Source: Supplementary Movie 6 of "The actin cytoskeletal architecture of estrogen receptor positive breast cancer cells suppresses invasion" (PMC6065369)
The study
The authors work with estrogen receptor-positive human breast cancer cells in culture, in mouse xenografts and in patient tumor samples. They ask how estrogen signalling affects the actin cytoskeleton, movement of the cell edge and invasion, and whether EVL, an actin regulator of the Ena/VASP family, plays a part.

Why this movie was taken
It compares cells with and without EVL knockdown, each with and without estrogen. All are live MCF7 cells filmed by DIC microscopy, which is label-free, so no colour or fluorescent marker is shown. Four panels, left to right: LKO (control vector) + vehicle (spelled "Vechicle" on the label); LKO + estrogen; EVL KD (shRNA knockdown) + vehicle; EVL KD + estrogen. Estrogen is estradiol (E2), given for 72 h. Images were acquired at 1 frame per second for about 45 min; the printed clock reads 00.6 min in the first usable frame and 44.6 min in the last. The picture is dimmer in the last frame. Scale bar 10 µm.

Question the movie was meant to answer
How does the outer edge of the cells behave over time in each of the four conditions, and does the effect of estrogen, if any, depend on EVL?

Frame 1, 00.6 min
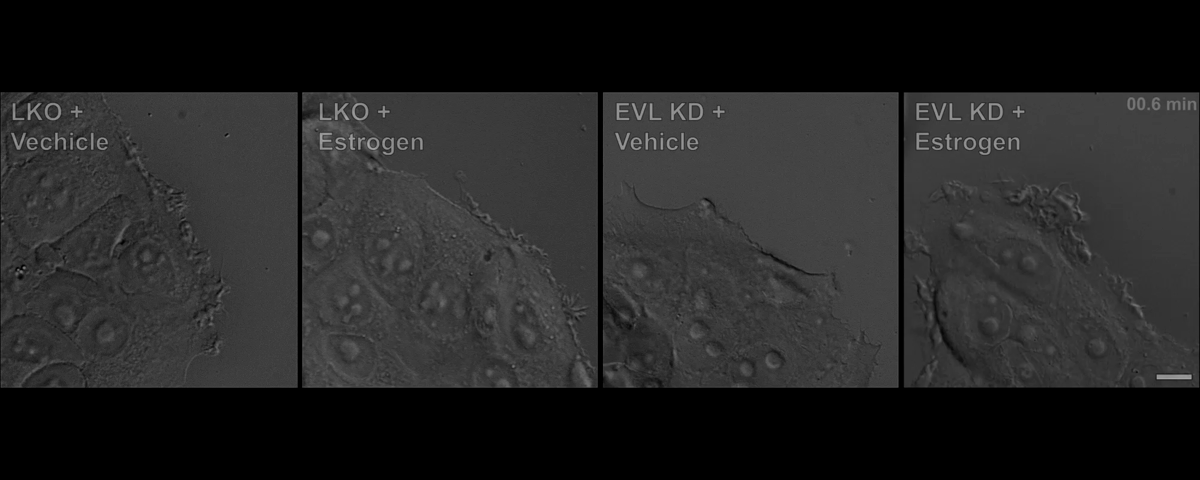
These MCF7 cells are epithelial cancer cells growing as cohesive islands, with nuclei and prominent nucleoli visible behind a margin that faces open substrate. At such free edges, branched actin networks typically push the membrane out as lamellipodia. Where a protrusion fails to hold its adhesions, it lifts and folds back as a ruffle, while myosin-driven actin bundles behind the edge pull against the substrate. Ena/VASP proteins such as EVL promote filament elongation and bundling, so they can influence both protrusion and contractile architecture. Estradiol acts largely through estrogen receptor-controlled transcription; after 72 h the cells should show an adapted state, and the movie tests whether that state changes edge behaviour and requires EVL.

At the start, control cells without estrogen carry thick, folded ruffles along much of their margin. Estrogen-treated controls have a flatter, smoother border, with smaller ruffles concentrated along part of it. EVL-depleted cells given estrogen bear large, crowded ruffles, the pattern expected if estrogen's restraint needs EVL. EVL-depleted cells on vehicle complicate this: their edge is thin and scalloped between pointed corners, probably membrane under tension between adhesions, or a recently retracted stretch. One frame of one field per condition cannot establish protrusion or retraction rates.

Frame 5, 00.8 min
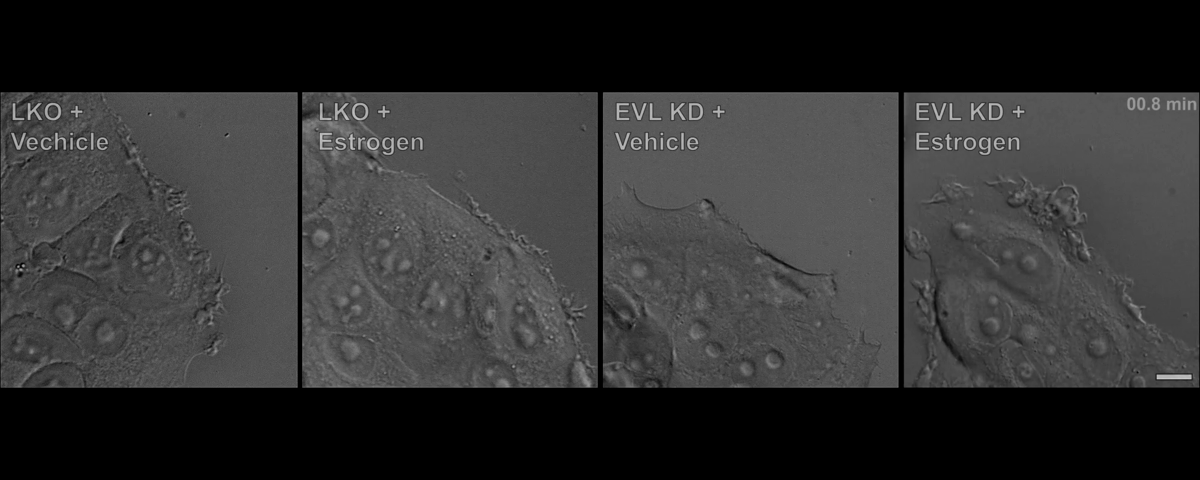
Over about 12 seconds, the ruffles change shape while the cell borders barely move, so membrane folding is the fastest edge process visible so far. The clearest change is in EVL-depleted cells on estrogen, where the large cluster at the island's tip rearranges its folds and one opens into a rounded loop, without the margin beneath advancing. Actin is probably still assembling in these lifted sheets as they curl backward, with little of that push becoming attached spreading. In estrogen-treated controls, a small fan of projections also changes shape, while the smooth border beside it holds; the vehicle controls' ruffles change only subtly.

EVL-depleted cells on vehicle keep their concave arcs and pointed corners, with only slight changes in the fine fringe. That fits membrane held under tension between adhesions and gives no sign of rapid retraction now, although slower retraction would not show in so short a time. The overall brightening is an imaging effect.

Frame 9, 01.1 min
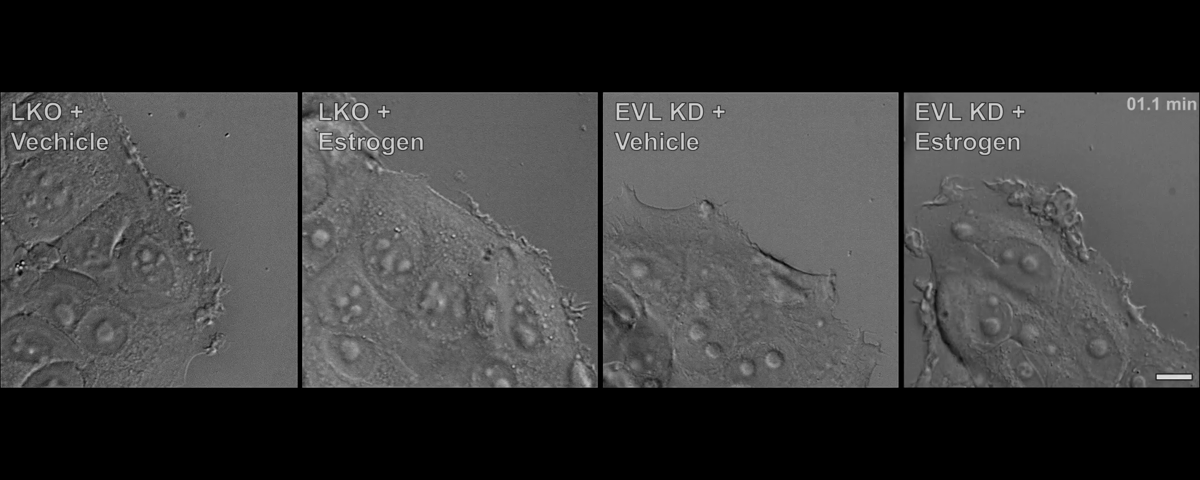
The lifted membrane keeps remodelling over these 18 seconds or so, while the attached margins stay almost where they were. In EVL-depleted cells on estrogen, the rounded loop at the island's tip, described in the last note, tightens into a more compact knot, and the separate ruffle beside it curls into a new outline. A fold that opens and then closes within tens of seconds fits a sheet that assembles actin but lacks firm substrate adhesion, so its growth probably goes into recycling rather than spreading. Membrane tension or myosin pulling on the fold could also help collapse it.

In estrogen-treated controls, the fan of projections again rearranges beside a steady, smooth border, so estrogen has not abolished ruffling there. Ruffles in vehicle controls shift only slightly. EVL-depleted cells on vehicle hold their arcs between persistent corners, which strengthens the reading of anchored, tensed membrane over active retraction. The interval is still too short to compare net edge movement or judge EVL dependence.

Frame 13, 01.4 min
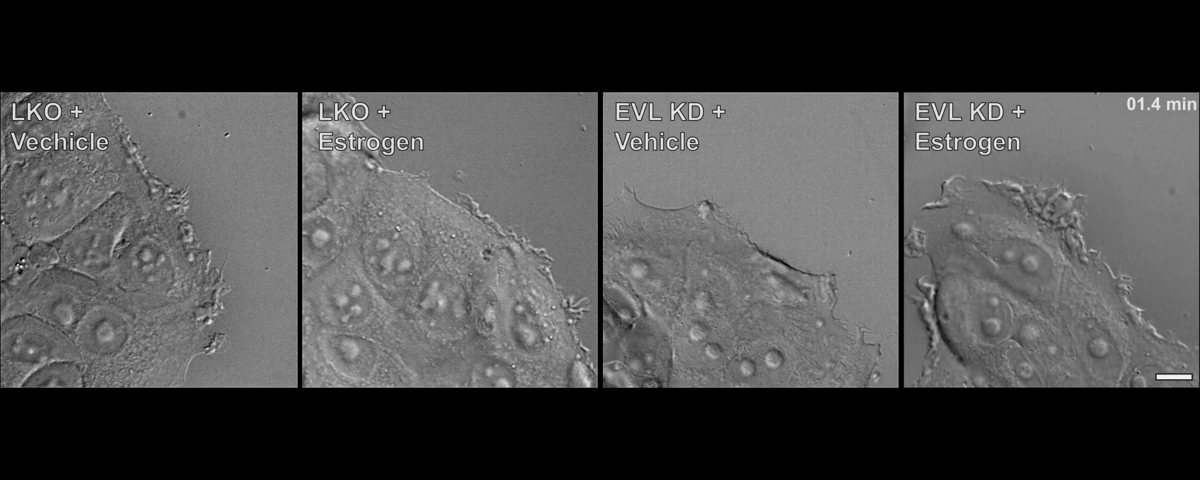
Ruffle turnover continues over about 18 seconds, with no clear net advance or retraction of any attached margin. In EVL-depleted cells on estrogen, the compact knot loosens into irregular, spiky folds. Having opened, tightened and now broken up within less than a minute, it fits lifted membrane whose actin keeps assembling and collapsing without stable adhesion. In estrogen-treated controls, the fan's separate fingers draw together into a shorter tuft, while small ruffles on the neighbouring border change shape. Vehicle controls again only shuffle their folds.

EVL-depleted cells on vehicle keep their long arc and its end corner in place, which again argues against rapid retraction. Fine ribs become more evident where the arc meets the corner, and the tiny hairs along it change. The tensed edge is therefore still locally active, probably through small actin-supported folds or membrane wrinkling under tension; DIC cannot separate these. The vehicle pair still gives no measure of EVL's effect on edge speed.

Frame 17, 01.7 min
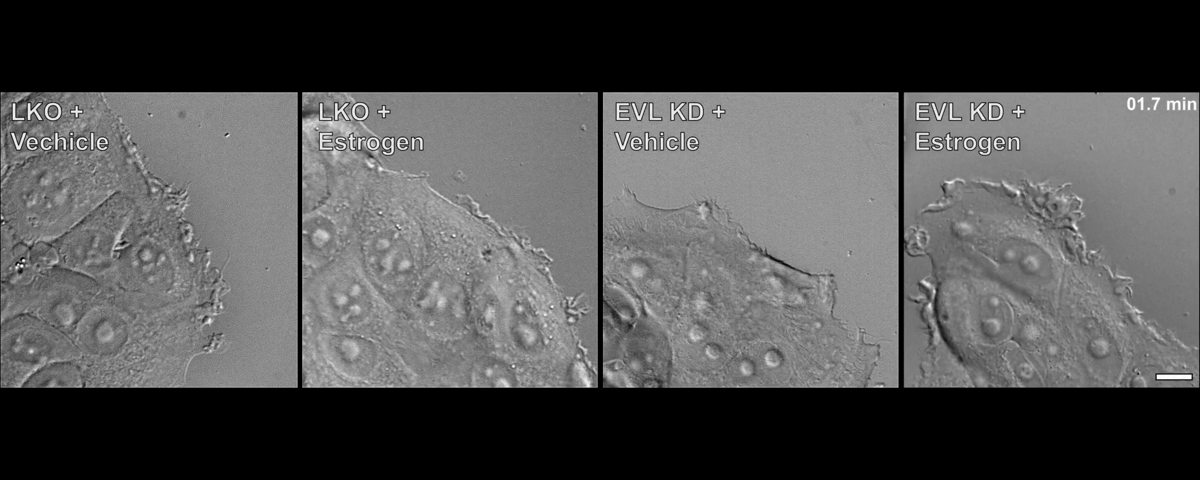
EVL-depleted cells on estrogen lift an upturned band along most of the tip's rim. The small fold at one corner rises and a low band reaches from it toward the rosette, so by 1.7 min the two are almost linked, while the attached rim gains no ground. Actin is probably assembling along the whole rim, with the separate ruffles only its tallest parts. The spiky folds regather into a rosette, and a ruffle farther down the flank lifts more prominently, so turnover is not confined to the tip.

Small spikes push out from the tensed edge of the EVL-depleted vehicle cells: two or three, a micron or two long, stand up where the taut arc meets the frilled border. Growth over about 18 seconds suits filopodium-like actin bundles, though membrane tethers or ruffle edges seen side-on could look alike. If they are filopodia, residual EVL, its relatives VASP and Mena, or formins could be elongating the filaments. The arc and its end corner stay put.

In vehicle controls, a hair-thin process that was already present lengthens outward from the ruffled margin. In estrogen-treated controls, the tuft stays compact beside a steady border.

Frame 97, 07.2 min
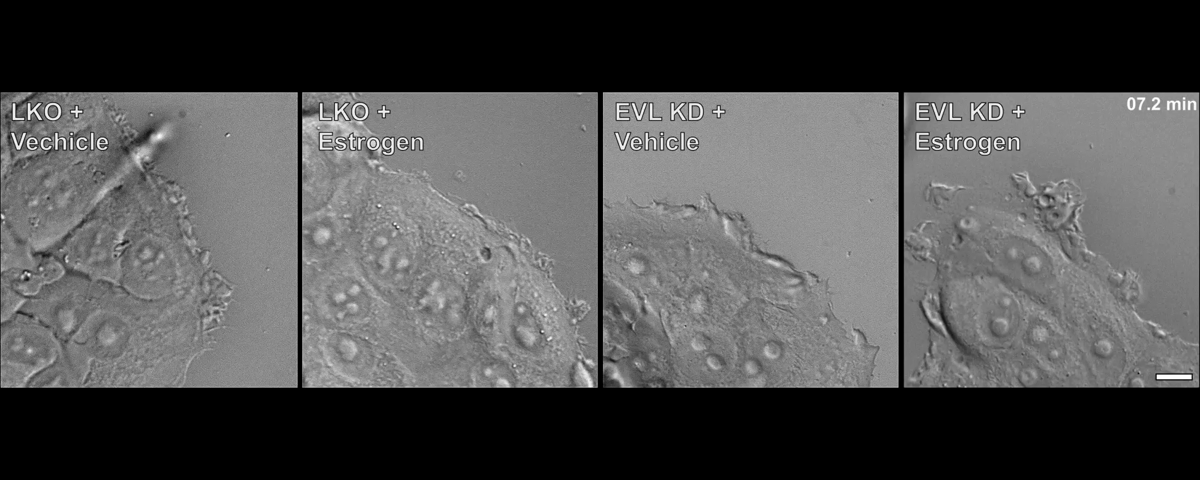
EVL-depleted cells on estrogen complete a first cycle of joining and splitting at the tip. By about 2.3 min an upturned band runs from one corner to the rosette. It withdraws toward the rosette by about 4.3 min, leaving a thin, flat sheet, and a new fold rises at the bare corner by about 6 min. Lifted membrane, probably actin-driven, thus comes and goes within minutes while the rim gains no ground. A second coiled ruffle swells on the flank.

EVL-depleted cells on vehicle shift from holding taut, scalloped edges to ruffling. The stretch between the two arcs thickens into ruffles from about 3 min. The first concavity holds until about 5.3 min and fills with ragged membrane by 6.2 min, and a ruffle replaces the long arc between about 5 and 7 min. Net gain is only about a micron. The end corner is reduced to a stub, yet another concave edge forms below it. Actin assembly probably overcame tension stretch by stretch, so anchored, tensed arcs and ruffles can coexist on one margin.

Vehicle controls gather folds into a thicker cluster with little net advance. Estrogen-treated controls rework small ruffles on a nearly stationary border, and their fan contracts. Estrogen's restraint thus looks weaker without EVL, but this is one field each.

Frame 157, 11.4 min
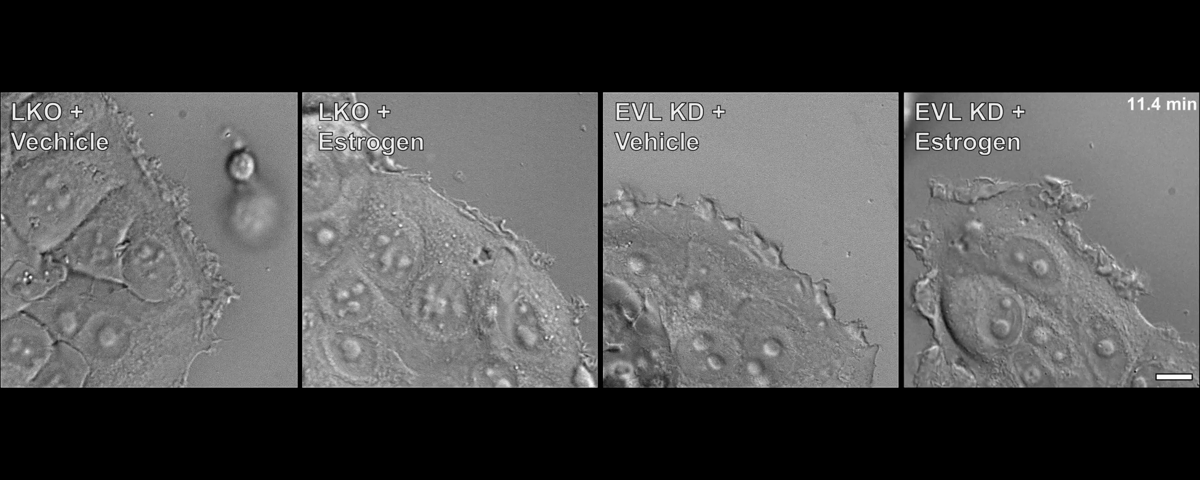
EVL-depleted cells on estrogen are now ruffling around most of their visible margin. At the tip, a small separate fold and the rosette become joined again by a long, upturned band ahead of the cell body, which begins at the corner at about 10 min and nearly reaches the rosette by 11.4 min. This second joining supports a thin sheet along the rim: probably actin-driven lamellipodium whose front lifts and folds. The rosette shrinks as the flank's coiled ruffle gives way to a longer chain of folds, so activity is redistributed rather than lost.

EVL-depleted cells on vehicle trade large ridges and spikes for smaller, repeated ruffles along a convex border. Their earlier advance has largely stalled, perhaps because assembly and rearward flow are balancing, while a pointed corner persists lower on the flank.

Vehicle controls grow and lose fine, filopodium-like hairs among persistent ruffles, with little net advance; the passing blurred bodies are floating material. Estrogen-treated controls keep low ruffles on a nearly fixed border. The contrast between the estrogen fields therefore persists, consistent with EVL-dependent restraint but not proof of it.

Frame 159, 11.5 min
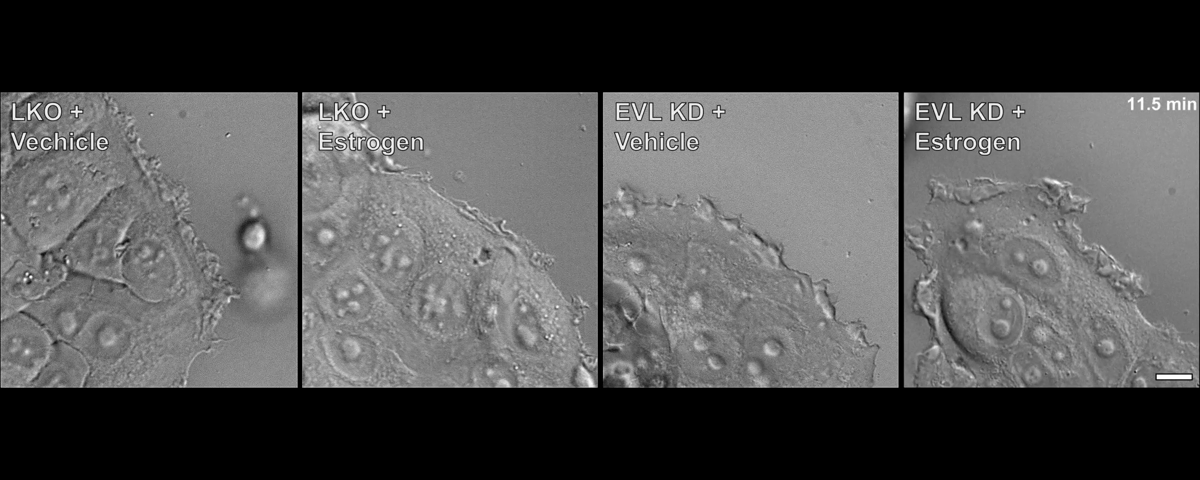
Over these few seconds the cells do almost nothing new, and all four attached margins hold their positions. Net edge movement, if any, therefore needs minutes to show, while membrane folds rearrange within seconds. In vehicle controls, short finger-like projections fan out a little more distinctly in the notch between two ruffle clusters. They may be actin-bundled microspikes or ruffle crests seen side-on, but the change is too small to count as new protrusion.

The largest movement belongs to a rounded body and its blurred companion beside the vehicle controls. They slide roughly 20 µm along the margin, far too fast for crawling, so medium flow is probably carrying loose debris or a detached cell. The neighbouring ruffles show no visible response.

EVL-depleted cells keep their small ruffles and pointed corner on vehicle, and their upturned band and flank folds on estrogen. Estrogen-treated controls stay low and steady, so the comparison is unchanged.

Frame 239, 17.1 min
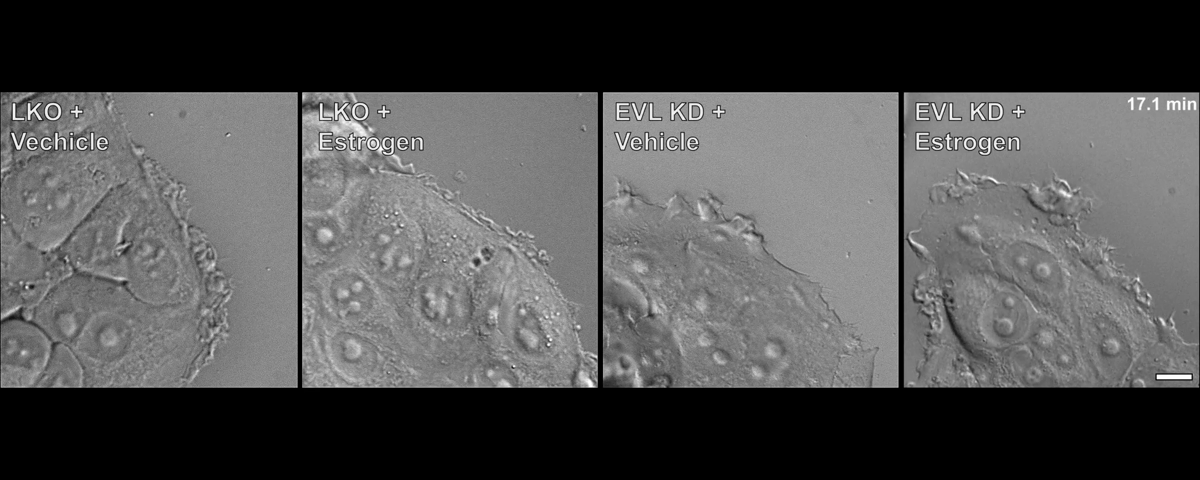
EVL-depleted cells on estrogen keep rebuilding their lifted membrane without pushing the tip far forward. By 12.5 min the upturned band splits into separate folds, which regather into a nearly complete band by about 14.5 min. From 14.3 min a thin sheet shows along the shoulder beside the tip. Its rim tips up into a narrow ruffle at 15.3 min and is largely gone by 17.1 min, leaving a smooth edge there and a curled fold lower down. This looks like one cycle of actin-driven extension, lift and collapse over about three minutes. Round vesicles behind the folds may be macropinosomes formed when ruffles close, though DIC cannot confirm uptake.

EVL-depleted cells on vehicle concentrate spiky ruffles near the top, while the lower flank loses its ruffles and flattens. That flattened edge gains no ground and slips back by about a micron, so here ruffling fades without spreading, probably because assembly pauses and tension smooths the edge.

Vehicle controls merge their ruffle clusters into a continuous fringe. Estrogen-treated controls hold their border, and the fan of projections that had been their most active site shrinks to a trace.

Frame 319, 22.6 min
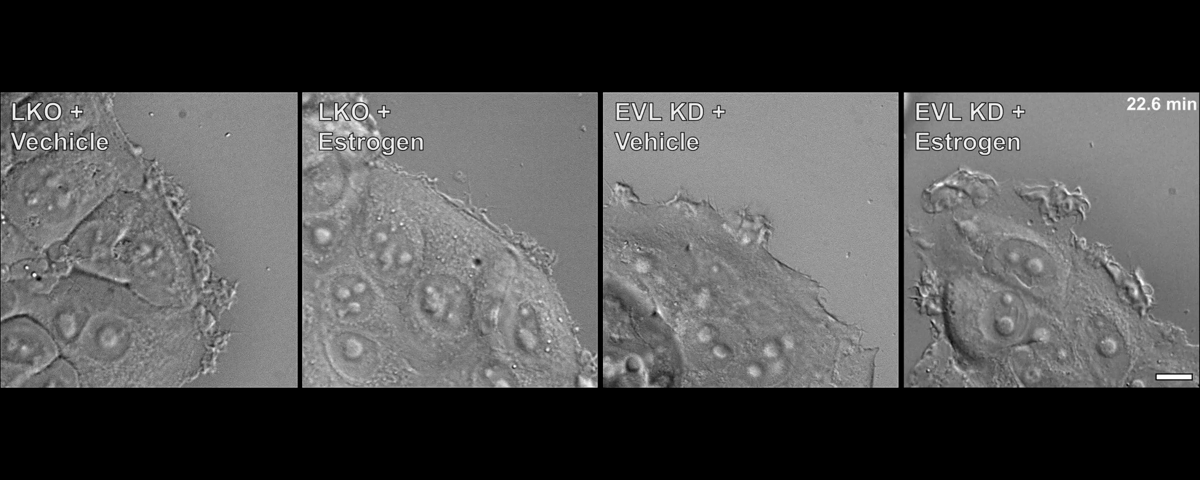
EVL-depleted cells on estrogen run repeated cycles of ruffling with little net advance. At the tip, separate folds merge into a nearly continuous upturned band by about 19.9 min. It then splits again, and by 22.6 min it has become a large curled ruffle and a compact rosette with smoother margin between them. On the opposite shoulder, the curled fold flattens into a thin sheet by 18.9 min, lifts again and shrinks to traces by 22.6 min. That second cycle supports the earlier reading of extension, lift and collapse over a few minutes, probably because new actin-filled membrane fails to hold adhesions. The junction behind the tip stays intact, so neighbouring cells remain joined while their free edges churn.

EVL-depleted cells on vehicle lose most spiky ruffles, keeping their main cluster on the shoulder above a thin, flat flank that does not advance. Vehicle controls break their continuous fringe into clusters, with little overall advance. Estrogen-treated controls retain low ruffles on a nearly fixed border, so the estrogen contrast persists across minutes.

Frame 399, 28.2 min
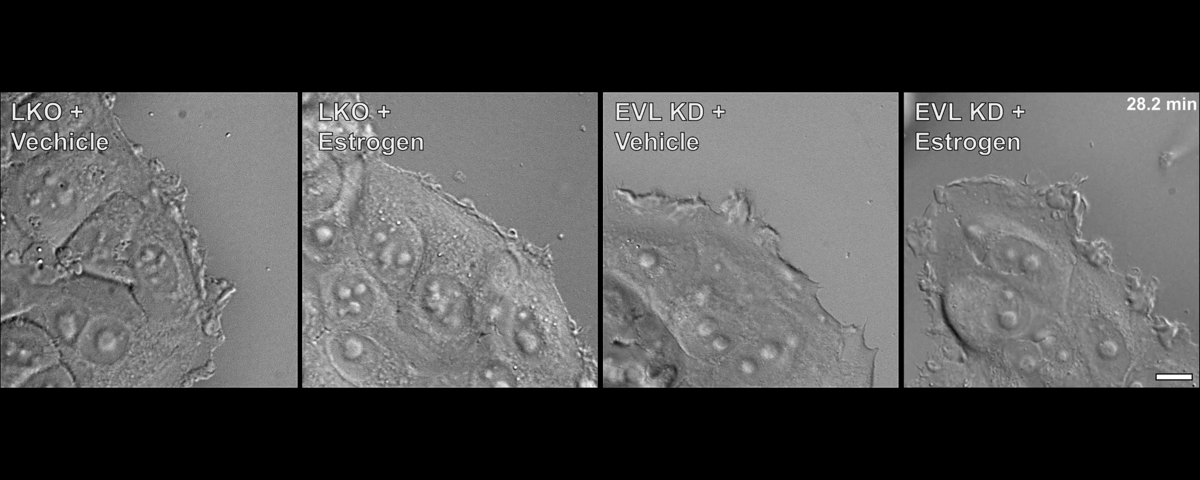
EVL-depleted cells on estrogen move their ruffling along the tip instead of rebuilding it in one place. The large curl at one corner shrinks by 24.4 min as a thin upturned band spans toward the rosette. The main fold shifts along that rim and joins the folds at the far corner by 27.2 min, and a new low band rises behind it. A lateral wave of actin assembly would explain this, although separate ruffles lifting and collapsing in turn could look the same. Most of the rim gains nothing, but from about 25.5 min thin membrane extends past the rosette and the ruffling zone at that corner moves out by about 4 µm. Behind it, a cluster of round vesicles shows at 23.6 min, and at 27.2 to 27.7 min a shrinking fold rounds into a small ring. This suggests ruffles closing into macropinosomes.

EVL-depleted cells on vehicle regain ruffling: by 28.2 min a long upturned band and a tall tuft line the upper margin, and the outer edge there and on the shoulder stands a few microns farther out, so the lull ended in protrusion. Their flank stays thin and pointed. Vehicle controls rework persistent clusters. Estrogen-treated controls spread small curls along an almost stationary border.

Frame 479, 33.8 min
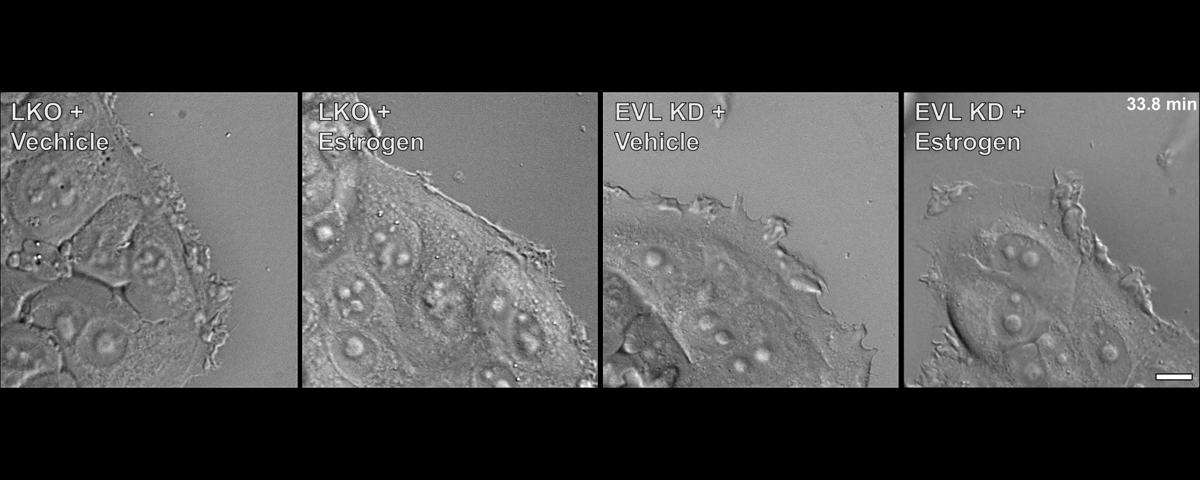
EVL-depleted cells on estrogen pull their tip ruffling apart. The thin band lifts into tall folds by about 30 min. These then separate, and by 33.8 min they sit as compact ruffles at opposite corners, with a flat, thin sheet between them whose rim has barely advanced. Actin assembly may have spread both ways along the edge, or the middle folds may have collapsed as the corners stayed active. Movement in both directions weakens my single-direction wave. On the nearby shoulder, a membrane fold rounds into a ball by 30 min and vanishes by about 32.8 min. It could be a rolled-up ruffle or a bleb, and membrane retrieval is plausible.

EVL-depleted cells on vehicle raise a broad fold on the shoulder by 32.8 min, and that stretch bulges outward by a few microns, so some protrusion probably becomes spreading there. Vehicle controls keep their persistent clusters. Estrogen-treated controls join small curls into a long, low ridge on a nearly fixed border: their ruffling is active and extended, but still shallow.

